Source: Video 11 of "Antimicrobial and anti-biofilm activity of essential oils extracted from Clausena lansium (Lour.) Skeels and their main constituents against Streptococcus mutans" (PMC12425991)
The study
The authors extract essential oils from the leaves, seeds and peels of Clausena lansium, a fruit tree, and test what they do to growth, biofilm formation and virulence gene expression in S. mutans, a bacterium linked to dental caries.

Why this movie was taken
It is one of a set of time-lapses comparing wells with medium only, untreated bacteria, and bacteria given each oil at three doses. According to the supplement's list, this well holds S. mutans UA159 in BHI broth with 0.50 mg/mL peel oil (EOP), half the minimum inhibitory concentration. One well of a 96-well plate is shown in greyscale, with no fluorescent marker described; it was filmed with an automated live cell imager at 4× magnification, at 37°C with 5% CO2. The paper states one image every 30 min for 48 h, but the file has 71 frames, so the exact time per frame is unsure. No clock is visible; the scale bar appears to read 2000 µm.

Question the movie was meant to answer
Does the bottom of the well change over time with this dose of peel oil, and if so when, where and how?

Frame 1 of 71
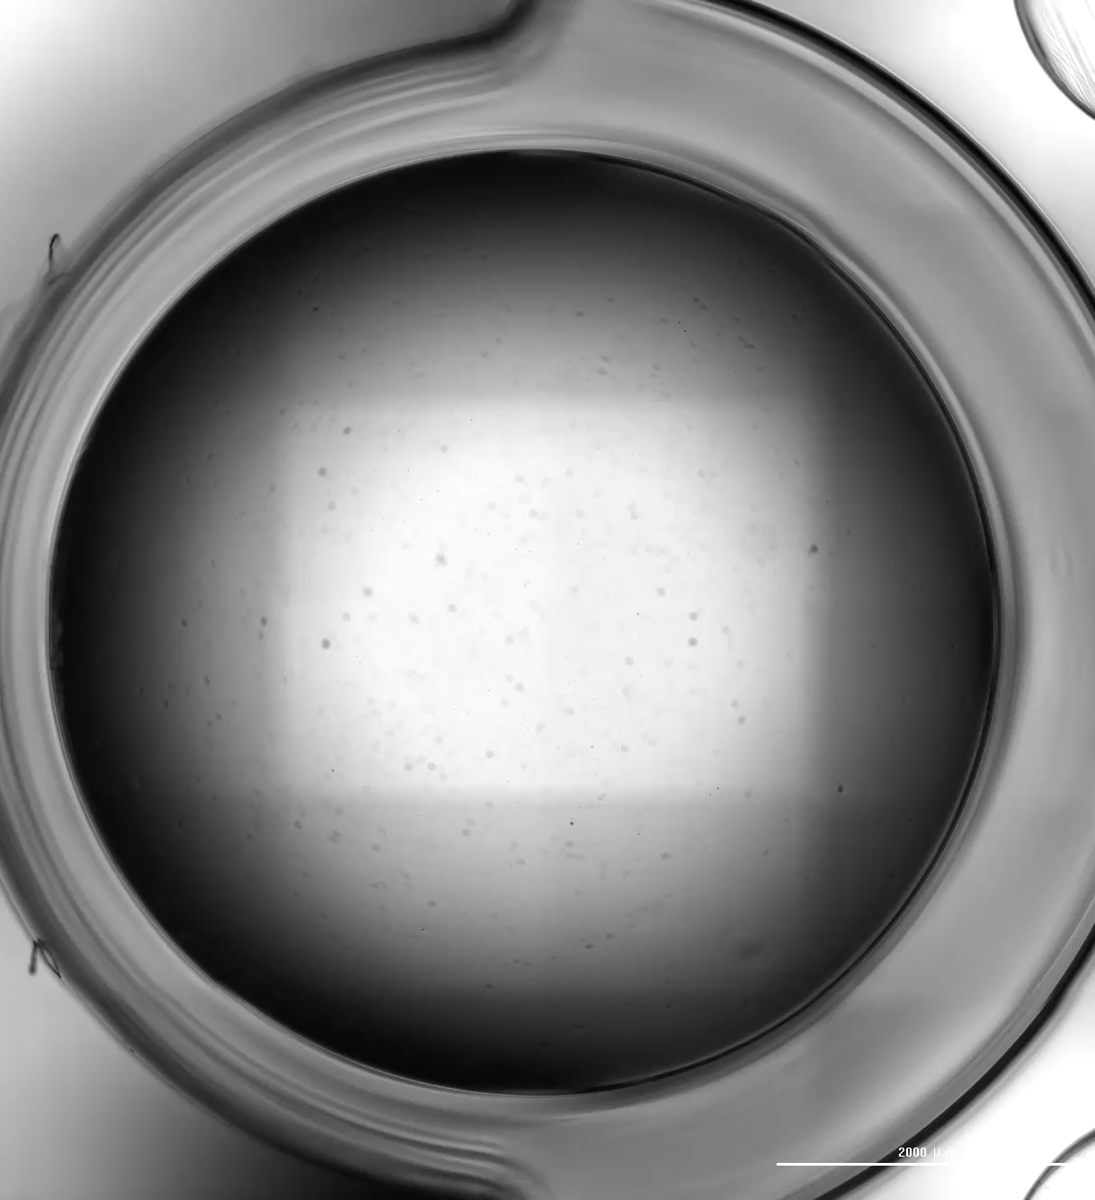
Streptococcus mutans is a non-motile, chain-forming coccus that ferments sugar to lactic acid and settles onto surfaces as a biofilm. Known work shows that surface adhesins such as SpaP help it attach, and that, given sucrose, its glucosyltransferases build sticky glucans that bind cells into a matrix; BHI mainly supplies glucose, and whether sucrose was added here is not stated. Peel oil is hydrophobic, and plant terpenes in other bacteria partition into membranes, making them leaky and disrupting energy metabolism. At half the inhibitory dose, growth should be possible, so the experiment asks whether cells still multiply, settle and cover the well floor, and how late or unevenly.

For now the culture shows no visible biofilm: the floor is clear, with no film, mat or large clumps. Single cells, under about 1 µm, cannot be resolved at 4×, so the inoculum may be present but too sparse to see. The scattered round, mostly blurred spots lie out of focus, probably oil droplets suspended or floating in the broth, though bacterial aggregates or particles on the plate are possible. The bright central square and dark rim come from image tiling and the meniscus, so they do not map cell density.

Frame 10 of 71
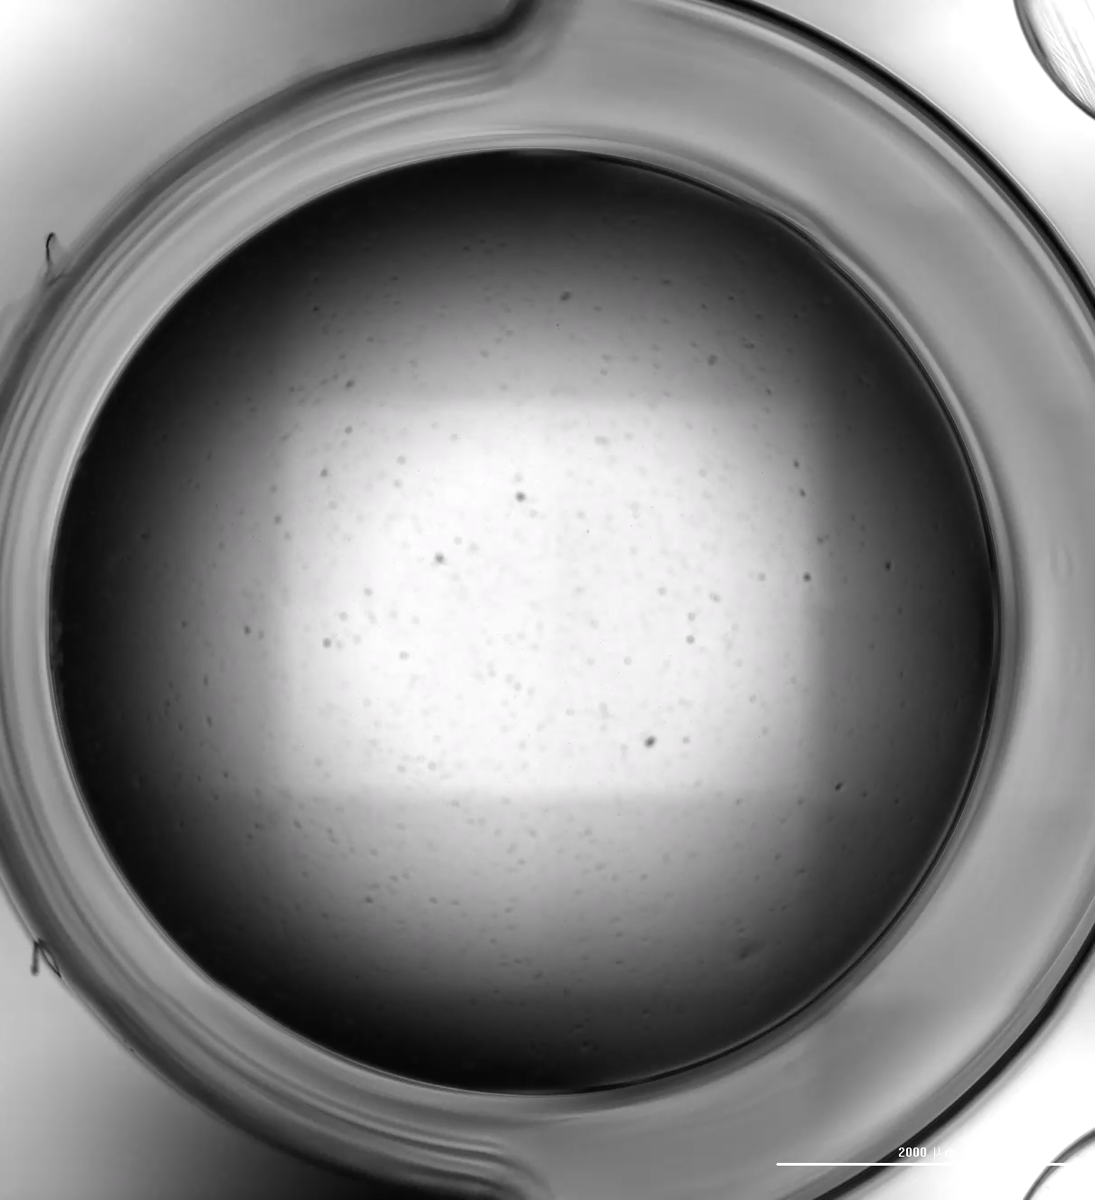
The bacteria have still not built a visible biofilm, but some founders are probably already multiplying. No film, mat or spreading patch has formed on the well floor, and the light passing through shows no measurable clouding. The two clumps that now stand out, one near the centre and another toward the lower right, were barely detectable in frame 1 and gained contrast in place in almost every frame, about tenfold in all. That steady rise fits growing microcolonies better than a well-wide lag ending at one moment; the rest of the population is either slow or below what 4× can show.

The untreated well makes the oil effect plain: by this frame it already transmits only about a quarter of its starting light. At the stated interval this is about 4.5 h, so the oil probably delays or slows growth, perhaps because cells with loosened membranes spend energy on repair; only one well per condition is compared.

Faint spots also became more numerous, but about half of the spots seen in frame 1 stayed in place and most did not darken. Similar spots fill other oil wells that stay clear far longer, and the medium-only well has almost none. They are probably oil droplets resting on a surface, possibly with a few bacterial clumps among them, rather than condensation on the lid.

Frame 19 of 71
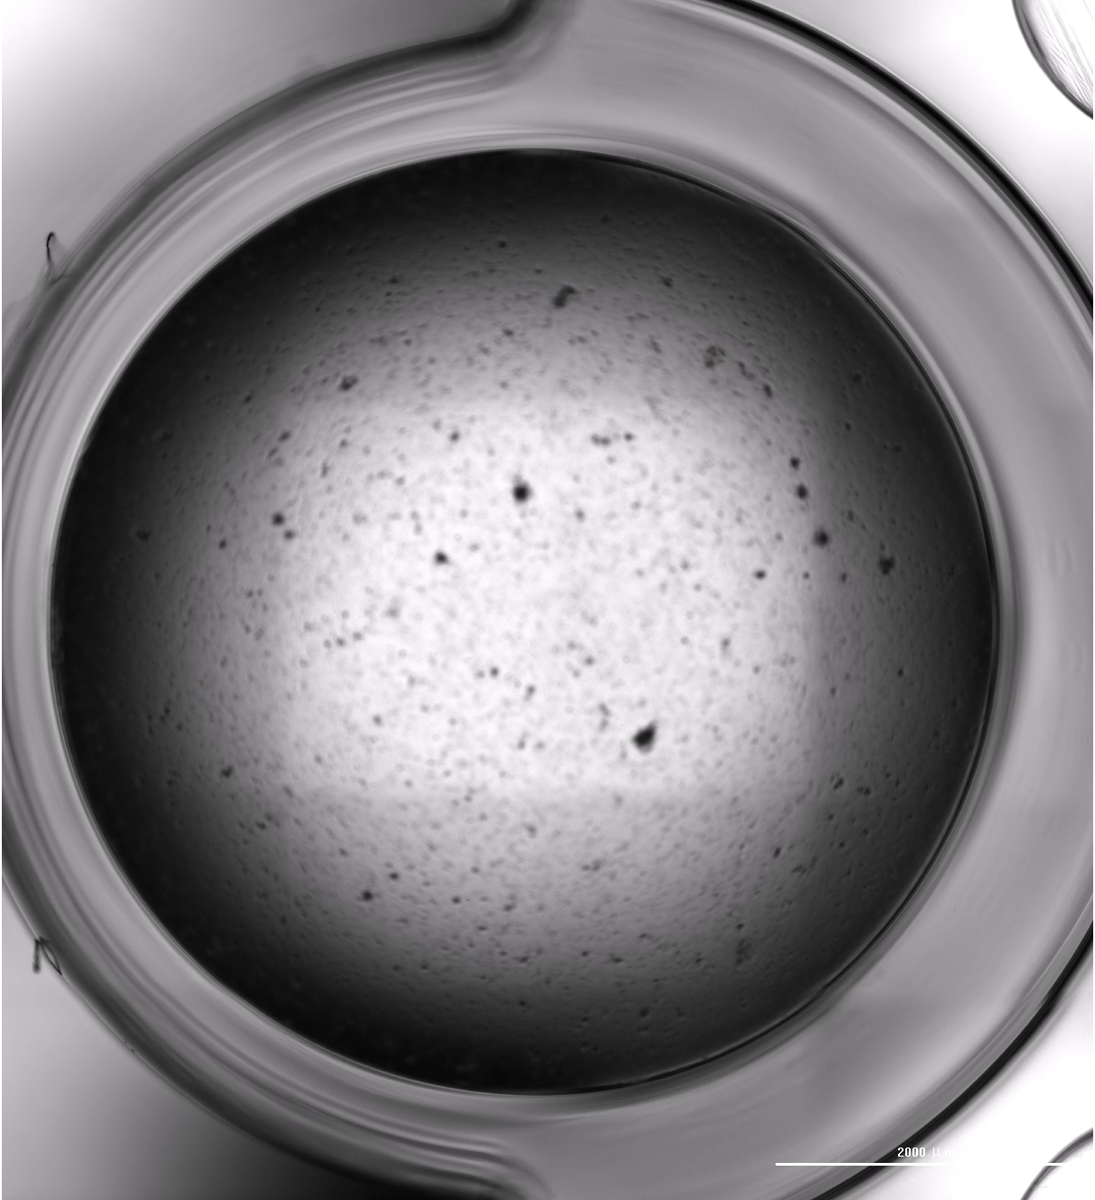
The bacteria are now multiplying across the well floor as separate microcolonies. The light they remove rises in the same proportion from frame to frame, doubling about every three frames (roughly 1.5 h at the stated interval), as expected for exponential growth. The two early founders darkened and widened steadily, and the larger became angular and lobed. A fine speckle emerged across most of the visible floor, as expected if many small attached groups were growing past the detection limit together. *S. mutans* cannot swim, and its daughters tend to stay joined in chains, so division alone can build clumps where founders settled; settling cells may add to them.

Most of these microcolonies are new rather than transformed early spots: only about one in eight of the strong spots had a clear counterpart in frame 1, while most of the first spots stayed faint or faded. The two populations are therefore probably different things, droplets first and bacterial aggregates later, though some colonies may have begun on oil. The well edge keeps its appearance, so refocusing is an unlikely sole cause.

At the stated interval this is about 9 h. Half the MIC evidently permits growth, but the colonies have not merged into a continuous film, whereas the untreated well is already almost opaque. The oil has therefore probably delayed growth by many hours.

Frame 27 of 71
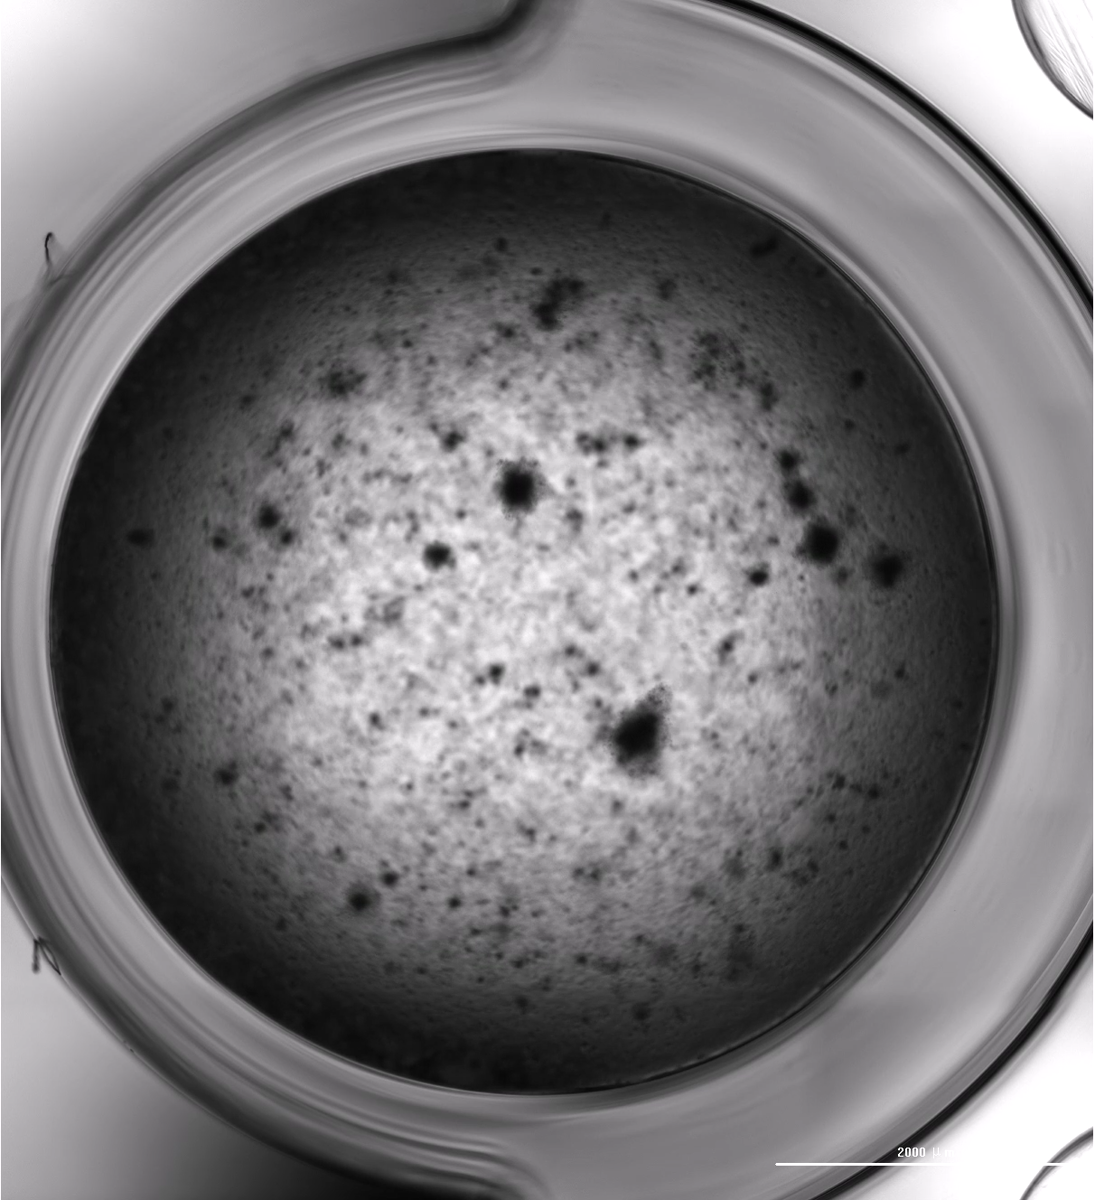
The bacteria are growing exponentially as separate, thickening microcolonies. The largest ones nearly kept their positions and darkened to near-opaque cores, almost tripling in width (about 0.10 to 0.28 mm for the one above centre) at a steady proportional pace. At the stated interval that is about 4 h, and the roughly eightfold gain in area equals three doublings, which division could explain, though capture of settling chains may add to it. In sucrose-fed *S. mutans* biofilms, only some settlers grow into microcolonies, and these also take in their neighbours (PMC7070081). The edges became granular and lopsided here, as expected if chains and small clumps are joining or growing outward at the margins.

Between them the fine speckle coarsened into a mottled carpet, and the light lost across the floor rose about fivefold, enough to erase the bright square, so biomass is rising on the floor, in the broth, or both. Cells remain patchy rather than a uniform film. Founders that were already detectable in the first frames became the largest colonies, so an early start, perhaps as a clump in the inoculum or cells gathered on oil, probably set that pattern. At this dose the oil is clearly not stopping growth.

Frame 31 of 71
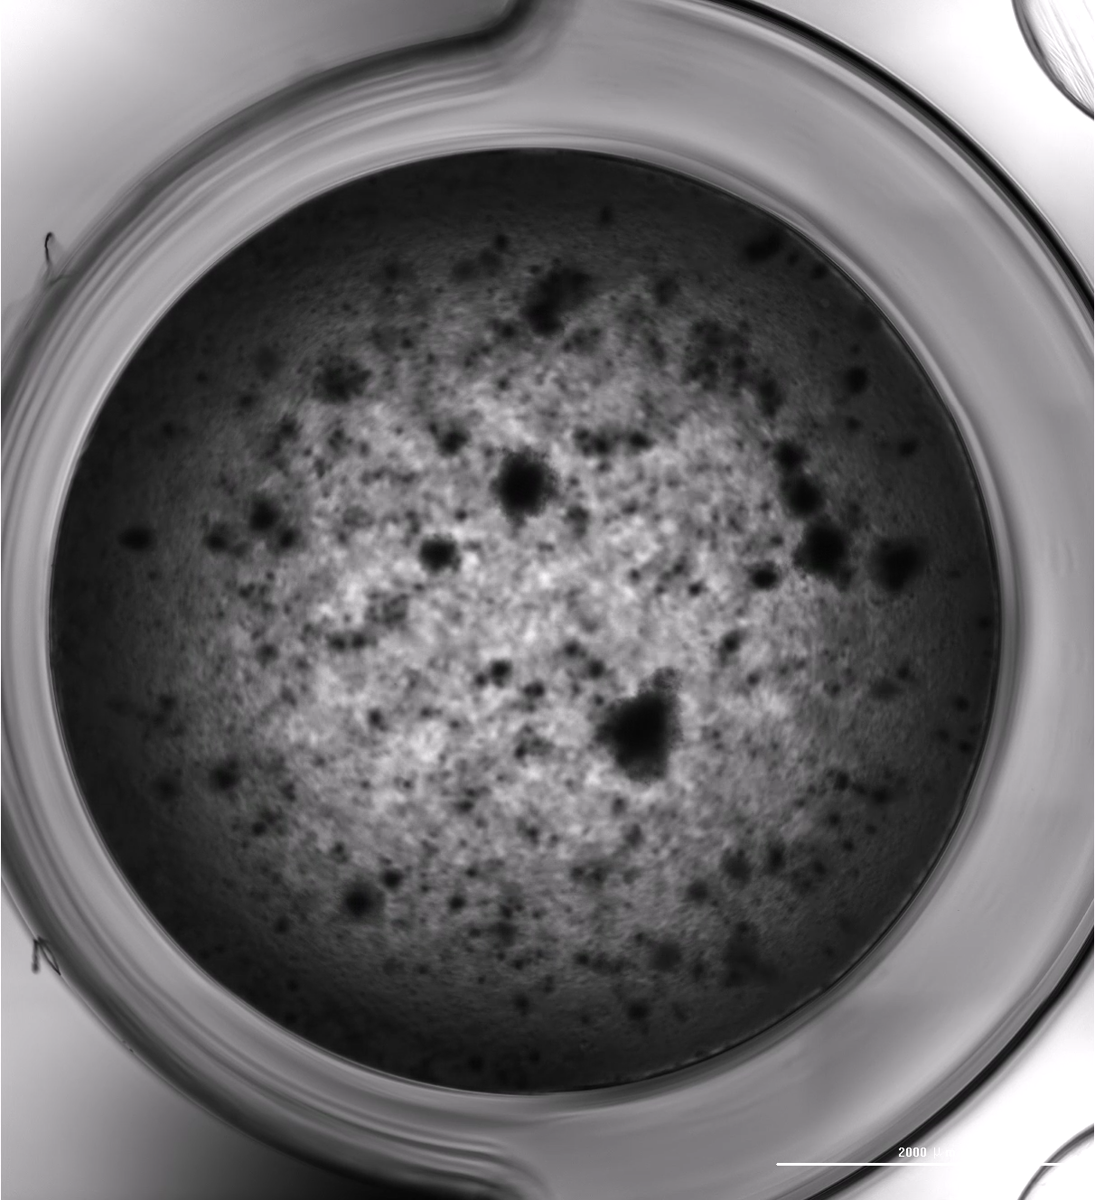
The bacteria are adding biomass throughout the well, faster per hour than at any earlier time. Over about 2 h at the stated interval, the light removed by the carpet roughly doubled in every part of the central floor examined, while the colony above centre widened from roughly 0.3 to 0.4 mm and the largest filled in its granular flanks and blunted its corners. The row of colonies on one side of the well has closed up and begun to touch, by growing outward rather than migrating.

Large and medium colonies widened by about 1.4-fold, and the small clumps of the carpet by about 1.3-fold while also darkening. Growth is therefore similar in proportion across sizes, as cell division would give; captured chains may contribute, but the sizes do not require it. Spread in height is invisible here.

Doubling now takes about four frames rather than three, so growth may be starting to slow as crowded cells compete for glucose. More aggregates are distinct near the well wall, so growth is well-wide. Yet pale gaps persist and the biofilm is patchy. The untreated well instead became opaque almost uniformly, so growth in scattered clumps is probably linked to the oil.

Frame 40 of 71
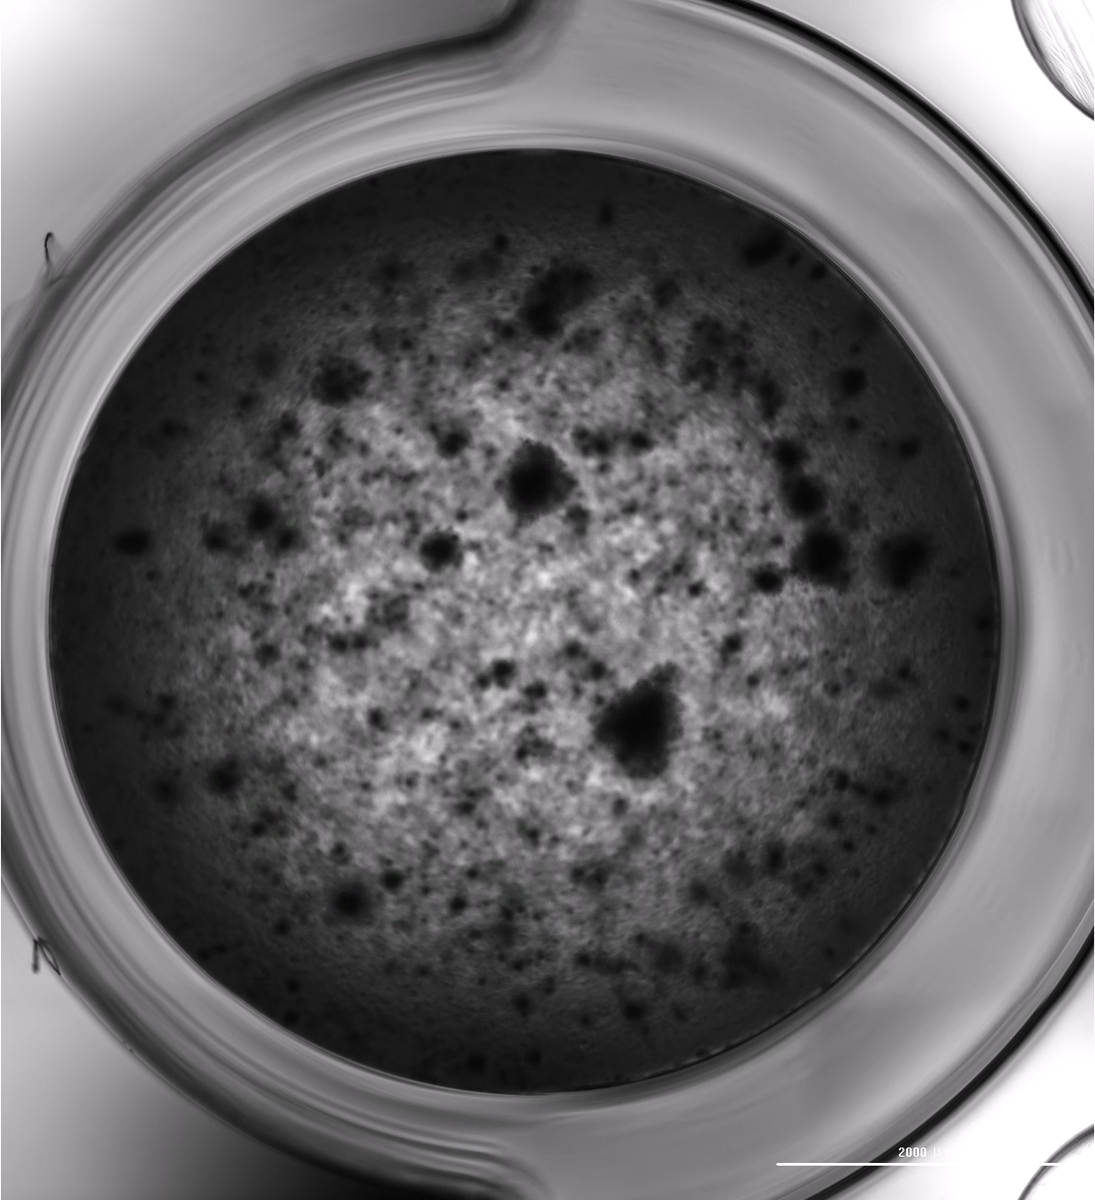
The culture has left rapid growth for a plateau. The carpet kept darkening until about frame 35, taking up roughly a third more of the light, and then stopped; over the last five frames, about 2.5 h at the stated interval, its pattern and transmission hardly changed, and it even cleared very slightly. Growing cells would have divided at least once in that time. Known work shows that *S. mutans* slows as it uses up glucose and acidifies its medium. That is the likely brake here, though pH was not shown and accumulating oil damage could contribute. The untreated well lost about 95% of its light before levelling off, against about half here, so fewer cells probably accumulated in this well.

The aggregates followed the same course. The one above centre widened from about 0.41 to 0.45 mm by frame 35 and little more after that, becoming lopsided and lobed, and the small clumps widened by a similar few percent. Large colonies therefore did not keep growing after the carpet stopped.

Some large aggregates are not firmly fixed. The one above centre shifted about 50 µm after its growth had ended, and others moved less and in different directions, while the carpet stayed still. They probably sit loosely on it, nudged or slumping rather than migrating. The pale gaps remain unfilled.

